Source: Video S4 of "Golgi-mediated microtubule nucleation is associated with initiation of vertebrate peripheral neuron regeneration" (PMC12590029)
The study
The authors dissociate dorsal root ganglia from adult rats into single sensory neurons, which cuts their axons, and study the Golgi and microtubules as the neurons respond to injury in culture.

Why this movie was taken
It is part of a drug experiment. The neuron is in medium with brefeldin A (5 µg/mL), which blocks transport from endoplasmic reticulum to Golgi and disassembles the Golgi; DMSO medium is the control, filmed separately. The cell expresses GFP-GPI (green), which labels cell membranes; the Golgi and microtubules are not labelled. Single panel, deconvolved widefield, 40x objective. The caption gives 24–40 h after injury; 49 frames imply about 20 min per frame (stated range 10 to 20 min). No scale is given.

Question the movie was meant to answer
What happens to the neuron's shape and to any extensions over these hours in brefeldin A?

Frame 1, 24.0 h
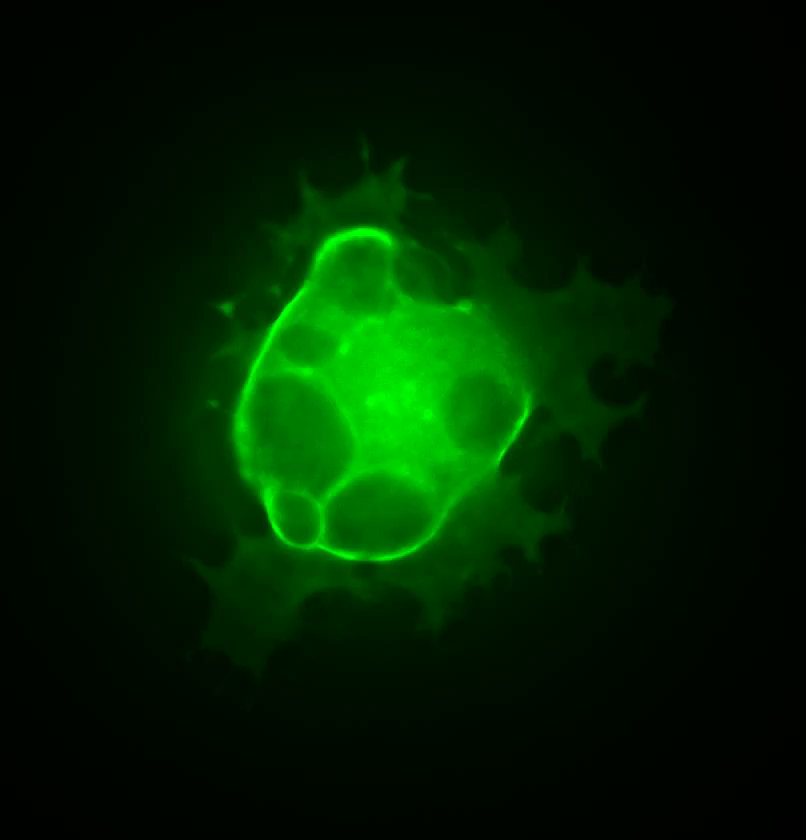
This is a single adult sensory neuron whose axon was cut off during dissociation, so to regenerate it must build a new one from a rounded soma. Growth normally relies on a secretory route: proteins and lipids made in the ER pass through the Golgi and reach the surface in vesicles, while actin and microtubules push and support the extension. The Golgi also nucleates microtubules itself [PMC4639703], including in the soma of fly neurons [PMC7394546]. Brefeldin A blocks the Arf activity needed for export from the ER [PMC11127164] and disassembles the Golgi, so it can starve a growing process of both new membrane and new microtubules. GFP-GPI uses the same route, so surface signal largely reports reporter delivered before the block, and newly made reporter should be held in the ER.

At 24 h the neuron has no axon-like process. It has spread thin, faint lamellae around much of the soma, with spiky, concave margins that suggest points of adhesion with membrane stretched or withdrawn between them. The soma's edge is sharply labelled, and its interior carries diffuse signal with a few brighter spots, consistent with reporter in internal membranes, though widefield blur contributes. Several large, rounded, dim compartments bulge within the outline, some with membrane rims. They are probably swollen vacuoles or blebs; one could be the nucleus, and attached unlabelled glia might indent others.

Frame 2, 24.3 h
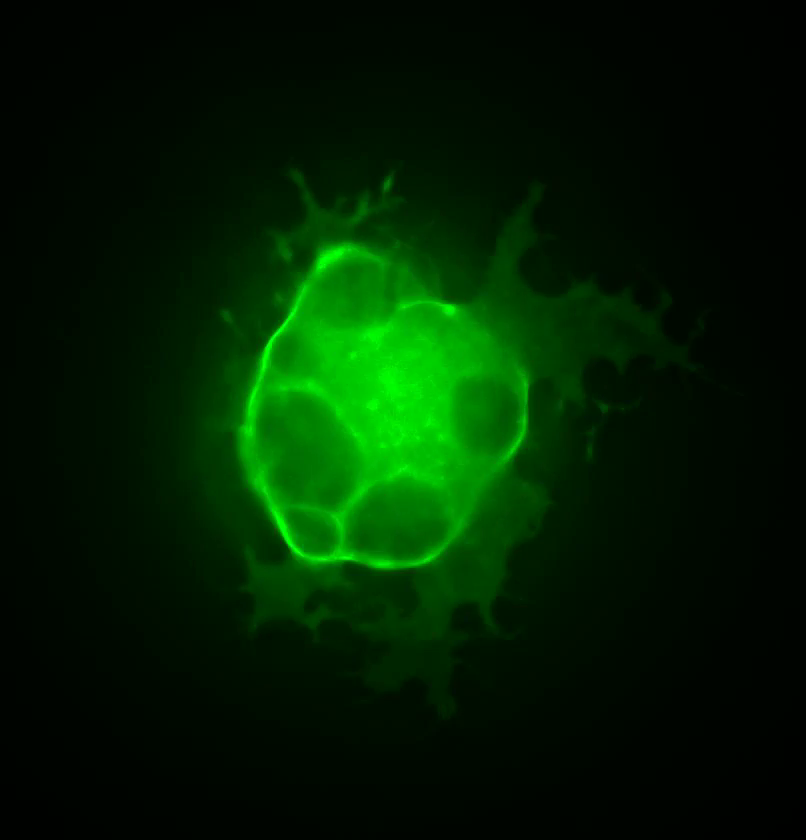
The neuron is actively remodelling its thin lamellae, but it is not yet building an axon. Within about 20 minutes it withdraws the far part of one basal lobe and pushes out a new tongue nearby, while the lamella on the opposite flank sends up a finger and reaches farther outward. Scalloped bays and thin, beaded threads lie where lamella stood before, probably retraction fibres still held at adhesions. Gains in some places and losses in others suggest that actin, adhesion turnover and membrane already at the surface can drive this motion without new Golgi-derived supply, though endosomal recycling could contribute.

The soma's outline becomes smoother, as the top bulge pulls in and the small rimmed compartment flattens into the contour. Most of the large dim compartments persist, which argues against ordinary blebs, since in other cells those usually retract within minutes. Long-lived vacuoles now seem likelier, but indentation by attached cells remains possible.

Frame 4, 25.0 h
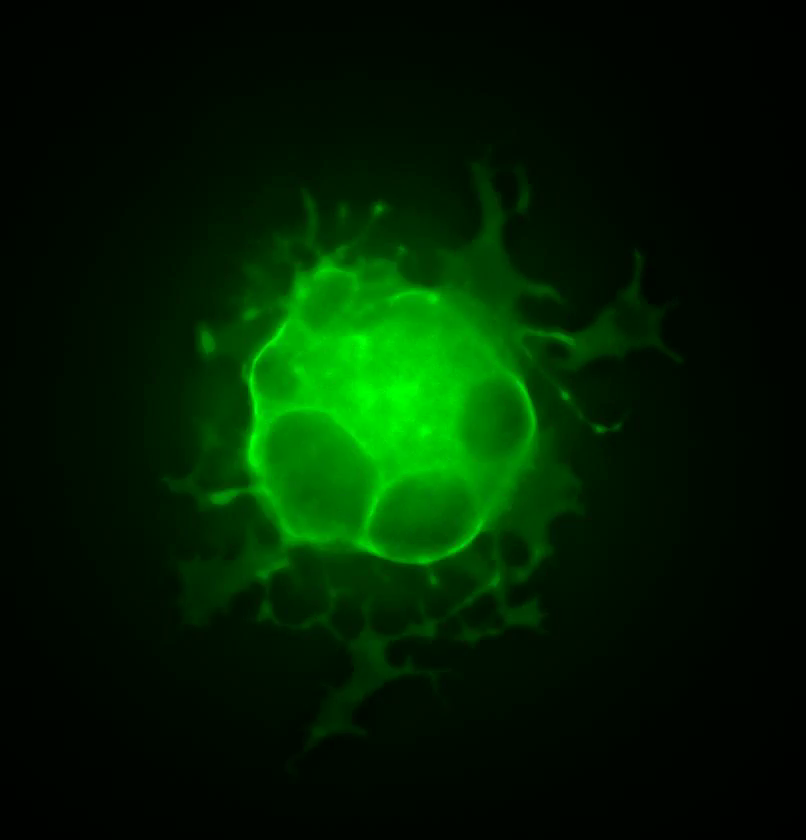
The neuron is breaking its spread lamellae into strands and patches while still pushing outward elsewhere, so this is turnover rather than simple collapse. Holes open and merge in the basal sheet, leaving a net of thin threads, and the flank lamella splits until its outer patch hangs from a narrow tether. Those distal patches probably stay anchored by adhesions while actomyosin pulls the membrane between them back. They still extend fingers, the basal tongue advances, and new footholds appear on the opposite side. Nothing consolidates into an axon-like shaft; outgrowth remains short and points in many directions.

The soma's compartments also change. The small rimmed one flattens in steps and disappears as its large neighbour fills that corner, and the apical one shrinks. Gradual flattening suggests squeezing, shrinkage or movement out of focus more than abrupt vacuole fusion, though a fusion between frames could be missed. This weakens the case that all are stable vacuoles; mobile attached glia remain plausible.

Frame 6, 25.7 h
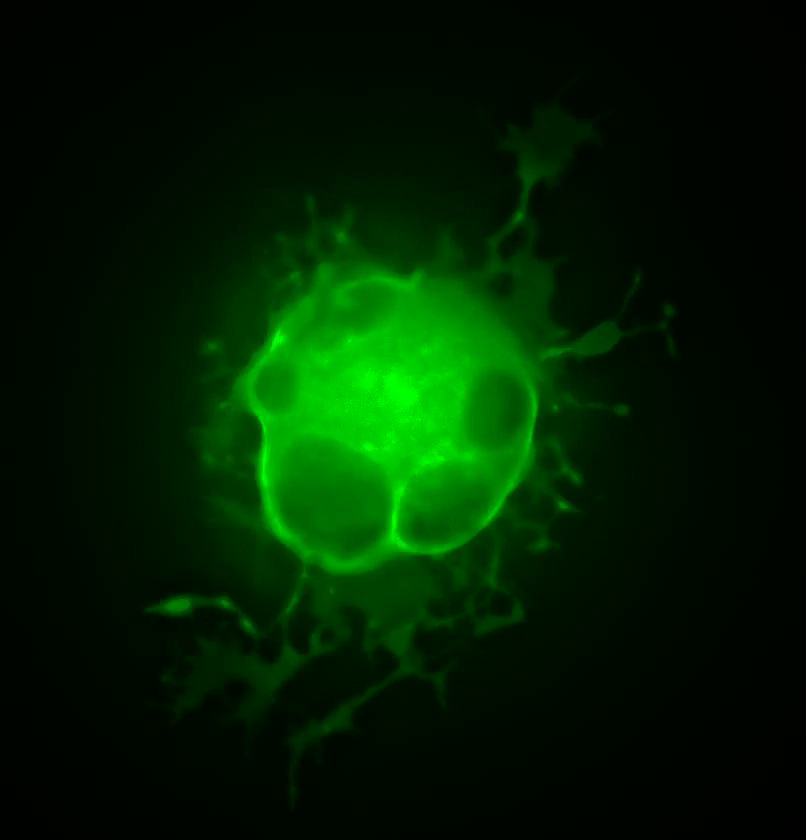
The neuron now drives some of its outgrowth farther out, but as small spread pads on thin strands rather than a stable shaft. Near the apex, a finger of lamella thins to a beaded thread while its tip moves outward and fans into a spiky, growth-cone-like patch. The flank patch instead condenses into a spindle on fine branches, and the basal tongue narrows to a long tip. Next to it, a broad lamella becomes a curved, beaded strand beside a newly spread web. Probably actin protrudes at anchored tips while contraction and tension draw the intervening membrane into tethers. Whether microtubules enter these strands cannot be seen.

The soma's contents have also been turning since 24.0 h. The four lasting compartments all drift the same way round, the largest by roughly 45°, the small one above it by about 30° and the others by about 10–20°. Such shared motion fits compartments carried by one cytoplasm better than separately crawling cells. The two large basal compartments keep a sharp boundary, so they have not fused. The rimmed compartment at the apical shoulder disappears, while another lies beneath a neighbouring arc of membrane. Labelled membrane runs around the outer side of most compartments, which favours vacuoles or persistent blisters and weakens the earlier attached-glia reading without excluding cells above or below.

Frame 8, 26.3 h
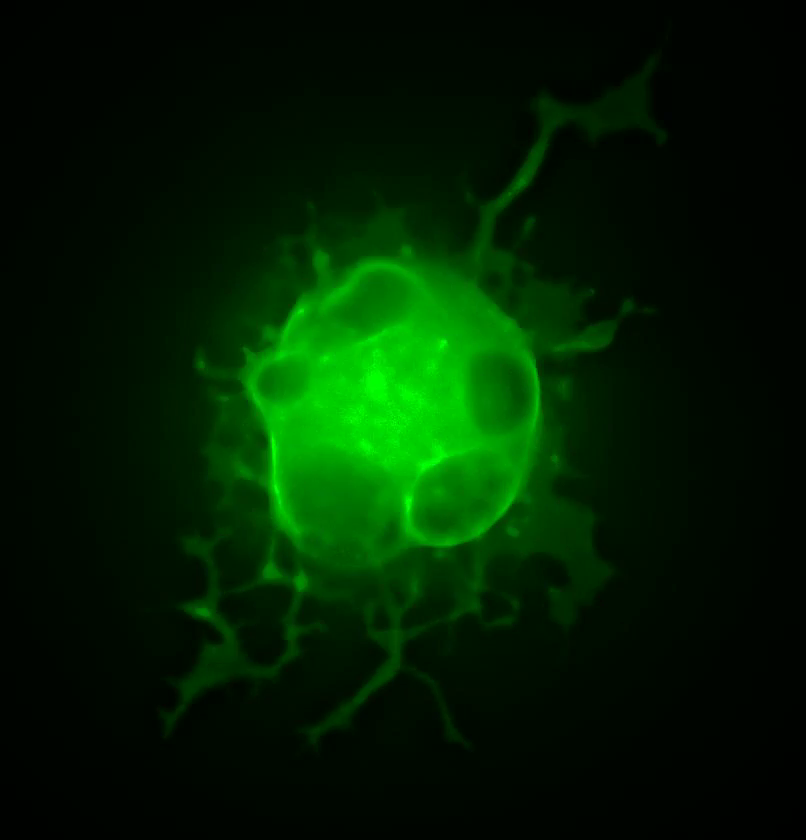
The neuron now turns its apical extension into the most neurite-like process so far. Its spread tip moves outward by roughly a third of a soma width in 40 minutes, and the membrane behind it becomes a longer, thicker and more even strand. This could be early consolidation, with cytoplasm and perhaps microtubules entering behind an actin-driven tip, or just lamella drawn taut between adhesions; only persistence will tell. Elsewhere turnover continues. The basal web thins into a forked strand, the curved beaded strand is lost or absorbed into a new branching network, and a fresh lamella spreads from the opposite basal flank, so outgrowth is still multipolar.

In the soma, the largest basal compartment loses its sharp outer rim by 26.0 h but keeps its bulge, so it has not collapsed. Its membrane probably shifted out of focus, or the neuron no longer covers it, which makes the glial reading plausible again there. Its neighbour stays sharply rimmed, and the apical compartment enlarges.

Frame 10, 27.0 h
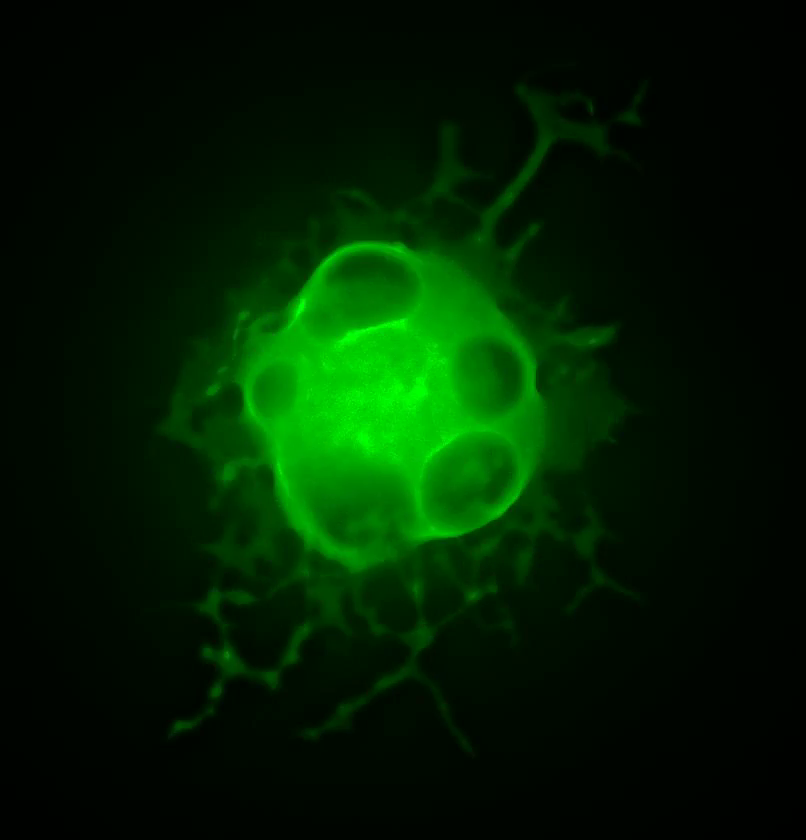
The neuron fails to carry its apical extension further, so the possible consolidation at 26.3 h now looks more like lamella drawn taut. The spread tip thins to a thread by 26.7 h, then breaks up into fine branches and pulls back slightly, while a small new web opens at the fork behind it. The supporting strand persists without clearly thickening. Contraction probably outpaces actin protrusion at the tip; a shortage of new membrane under brefeldin A could contribute, but this cell alone cannot show that.

Turnover continues around the soma. The basal flank lamella narrows to a branched strand and another patch shrinks to a beaded thread, as fresh lamellae spread on both flanks. The basal fork's tips barely move, suggesting lasting adhesions.

In the soma, the apical compartment rounds and bulges outward, which suggests swelling or a shift in focus. The largest basal compartment regains a labelled outer edge, making its earlier loss more likely a focus change than uncovering, and weakening the glial reading there.

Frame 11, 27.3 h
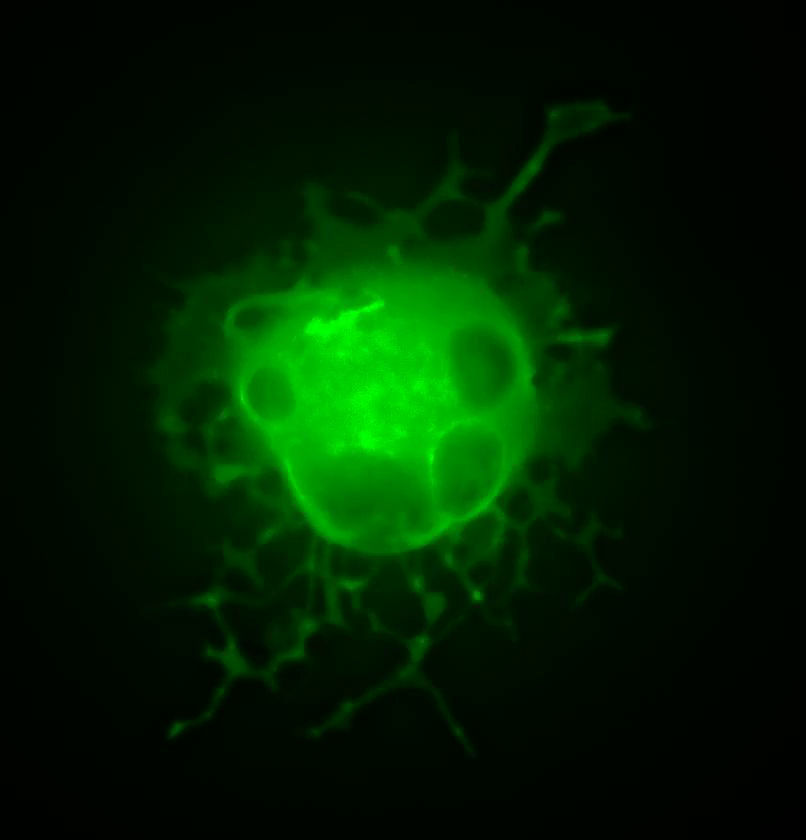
The neuron loses its large apical compartment within 20 minutes, and the soma's apex draws inward. Where the compartment's inner boundary lay, a smooth labelled edge becomes a bright, jagged streak, probably membrane that has lost tension and folded. This makes true swelling at 27.0 h likelier than a focus shift. A vacuole discharging at the surface or a persistent blister collapsing would both fit, though a departing attached cell or loss of focus is not excluded. A small rimmed compartment now bulges from the adjacent shoulder and could be a remnant or a new blister. The two basal compartments reshape against each other but keep a sharp boundary.

Outside, the apical extension loses its fine side branches and condenses to a compact pad on its persistent strand, without net advance. Fresh lamella arches around holes at the apex and spreads on the neighbouring flank, while the basal fork's tips hold. The neuron can therefore still protrude, but it has not committed to one axon.

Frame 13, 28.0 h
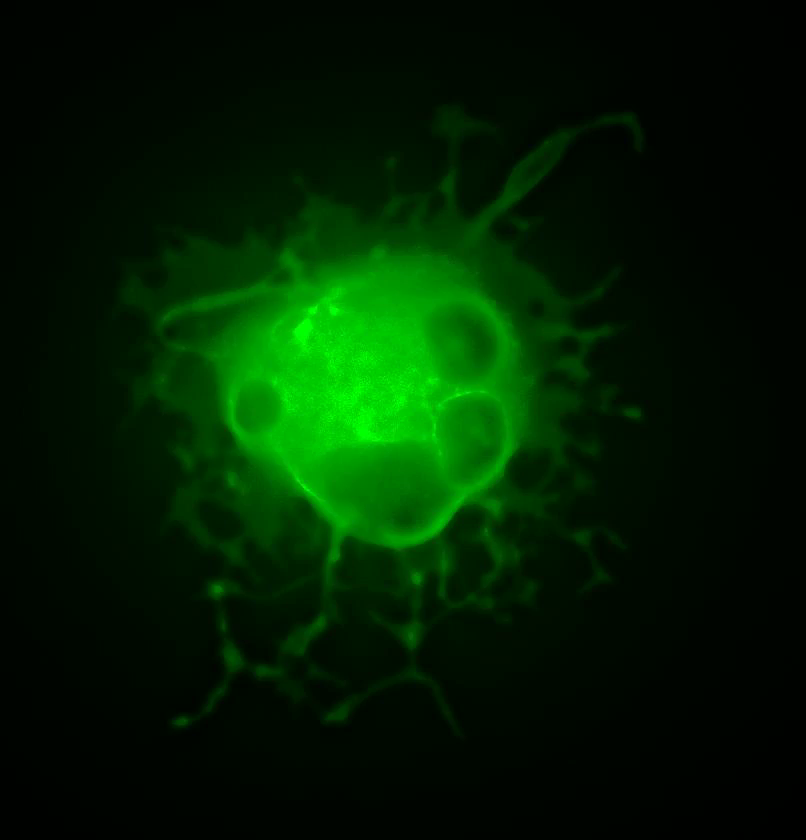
The neuron stretches its small rimmed shoulder compartment into a long, tapered loop, which reaches about a fifth of a soma width farther out by 28.0 h as the lamella beside it spreads. A pressurised blister should stay rounded, so this weakens the new-blister reading. Slack membrane drawn out by the spreading lamella seems likelier, though an unlabelled glial cell elongating against the neuron could make the same outline. The nearby jagged streak breaks into compact clumps, perhaps as folded membrane is smoothed out or internalised. The other large compartments stay separate and keep drifting the same way round, the largest by about 15° in 40 minutes, while the basal strands hold their places. The contents therefore turn under a surface that adhesions keep in position.

The apical extension still fails to advance as a growth cone. Its pad slides back along the strand into a spindle, leaving a thin, hooked thread beyond it. The arched apical lamella opens into a spiky margin while a neighbouring strand gains a small pad at its tip. Beneath the soma, fine threads give way to one thicker strand, possibly by merging under tension. The basal fork largely holds, though both its arms draw in slightly, so outgrowth remains short and multipolar.

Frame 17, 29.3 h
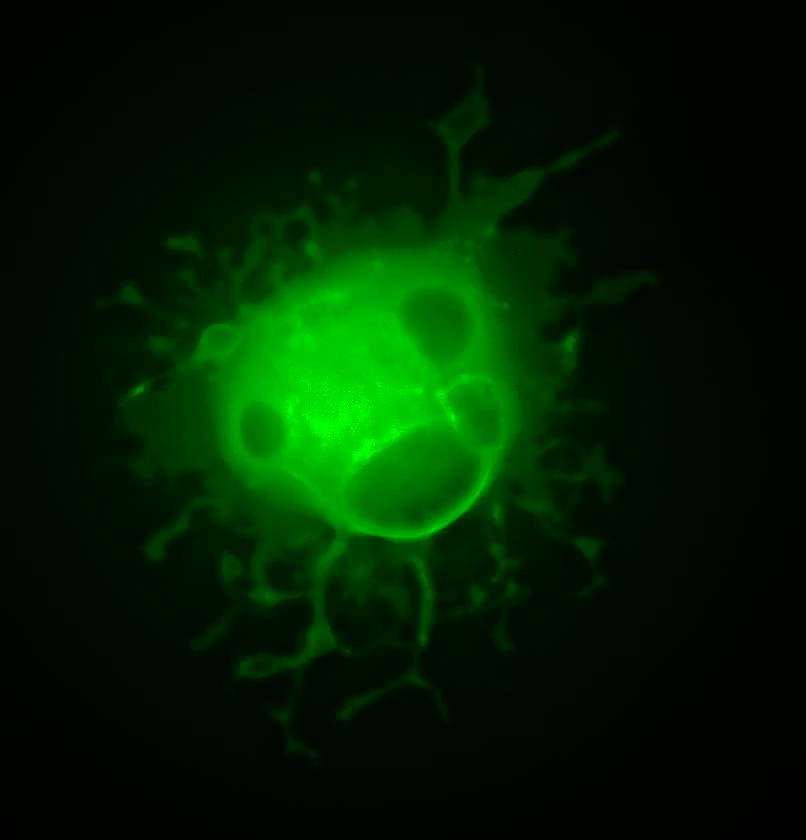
The neuron breaks up part of its spread lamella while its outgrowth shifts between strands. Near the shoulder, the lamella remains broad until 28.7 h, then splits into beaded strands and isolated patches. Over the same period, the tapered loop draws back to a small rimmed bulb on the soma, fitting slack membrane recoiling and making an elongating glial cell less likely. The nearby bright clumps fade, probably through smoothing or internalisation.

The apical spindle spreads into a web at its base, but its strand does not advance. Its neighbour's pad enlarges and sends out a finger, reaching roughly a sixth of a soma width farther. At the base, the outer-left fork withdraws, so those adhesions were not all lasting, while another branch extends. The central fork nearly comes apart: its stem condenses into a blunt, bright strand, and only a thin thread still joins this to the two outer arms. Those arms stay stuck down, so substrate adhesion rather than a continuous shaft now seems to hold them.

The compartments turn another 15–25° in the shared direction. The smaller basal one shrinks abruptly by 29.3 h, and its inner membrane becomes bright and kinked. This resembles the earlier apical collapse and suggests volume loss or squeezing by its rounding neighbour. Still no axon-like shaft forms.

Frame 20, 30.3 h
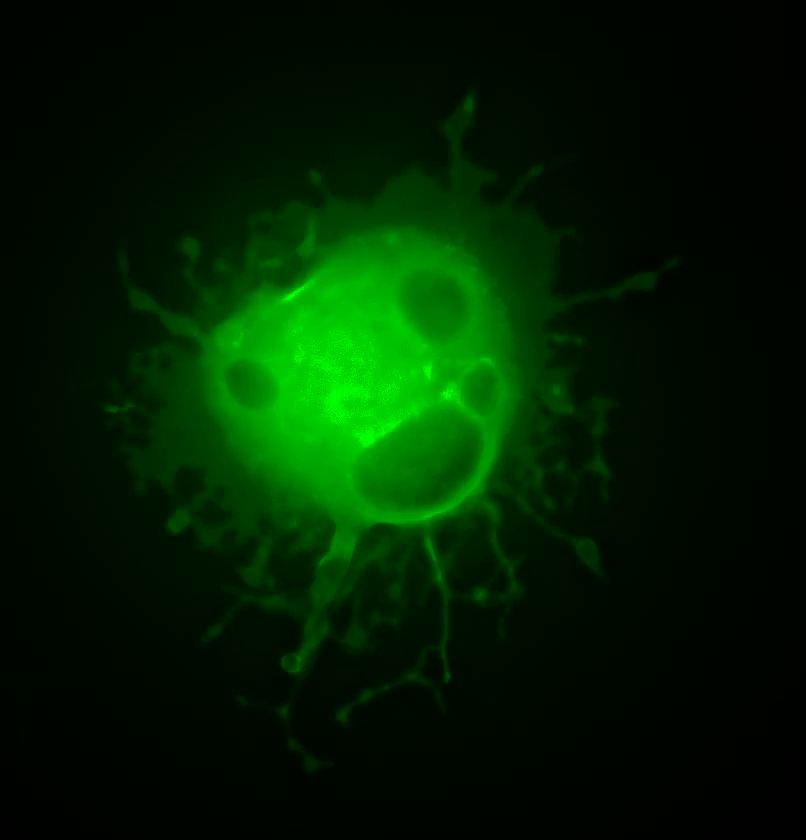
The neuron draws back its leading apical strands and respreads lamella around them, so the long-standing attempt near the apex is ending rather than becoming an axon. The spindle-bearing strand shortens to a stub and its neighbour's pad narrows and loses reach, while the lamella between them broadens. Retracted membrane may be reused there, without needing new Golgi supply.

Outgrowth shifts elsewhere. The blunt strand that had been the central fork's stem grows about a seventh of a soma width and passes the fork's junction by 30.3 h. The old arms now hang beside it on a thin loop, and the right one keeps shrinking. Protrusion has therefore restarted here from an older track. Both flanks bear slightly longer strands, and the shoulder bulb has drawn into the soma. The thick basal process loses its side branch by 29.7 h, leaving a small rimmed bulb, and straightens.

The turning of the soma's contents stops: the largest compartment stays in place and the small one opposite edges back. The smaller basal compartment collapses to a crescent by 29.7 h, then re-rounds at reduced size beside bright, clumped membrane. Its larger neighbour does not visibly grow, favouring volume loss over squeezing. Partial refilling seems possible, though a focus shift could contribute.

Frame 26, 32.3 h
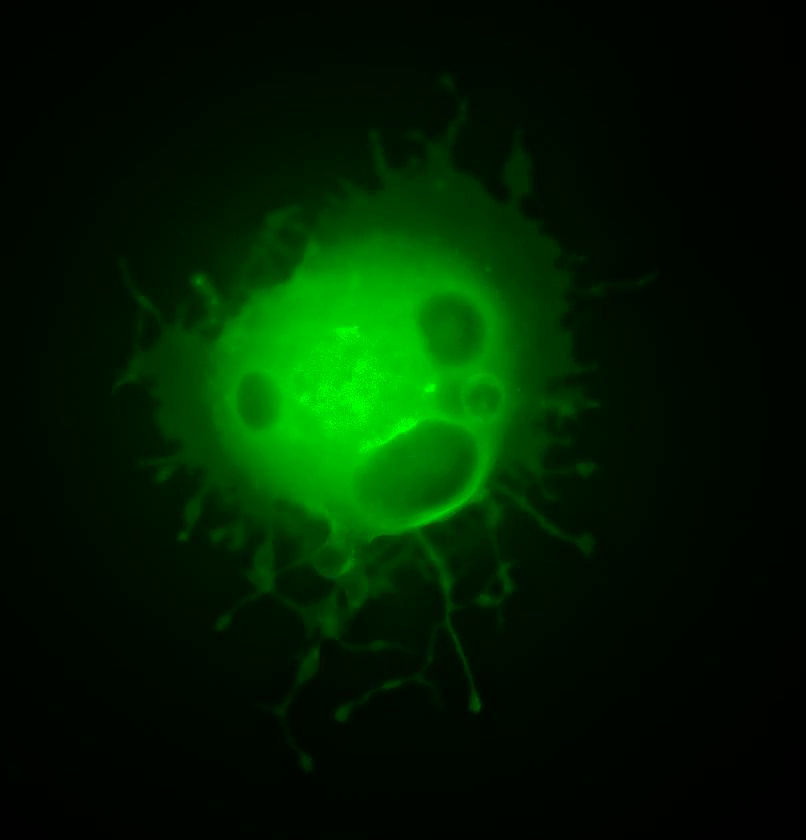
The neuron now dismantles its thickest basal process and puts more of its spread membrane into a broad lamella, so it moves further from building an axon. From 31.0 h the process swells near the soma into a rimmed bulb on a short neck, while the shaft beyond thins into a loose web; the bulb then shrinks by 32.3 h. Cytoplasm was probably drawn back from a shaft without enough internal support, though microtubules are unlabelled. The distal tip of this process remains anchored. The neighbouring central strand keeps growing, by about an eighth of a soma width, and ends in a small bulb. The remains of the older fork become its side branch, so this is the one place where outgrowth is still being extended steadily.

Lamella fills in around the apex and both flanks with a more continuous margin. The flank strands that had lengthened by 30.3 h now thin, and one shortens, so those gains were transient.

In the soma, the turning stays paused, and the compartment on the apical flank slips back by about 15°. The bright shoulder fold smooths away, consistent with slack membrane being taken up. The smaller basal compartment shrinks again to a ring beside a faint second one, so any refilling did not last; division or a focus change could explain the pair.

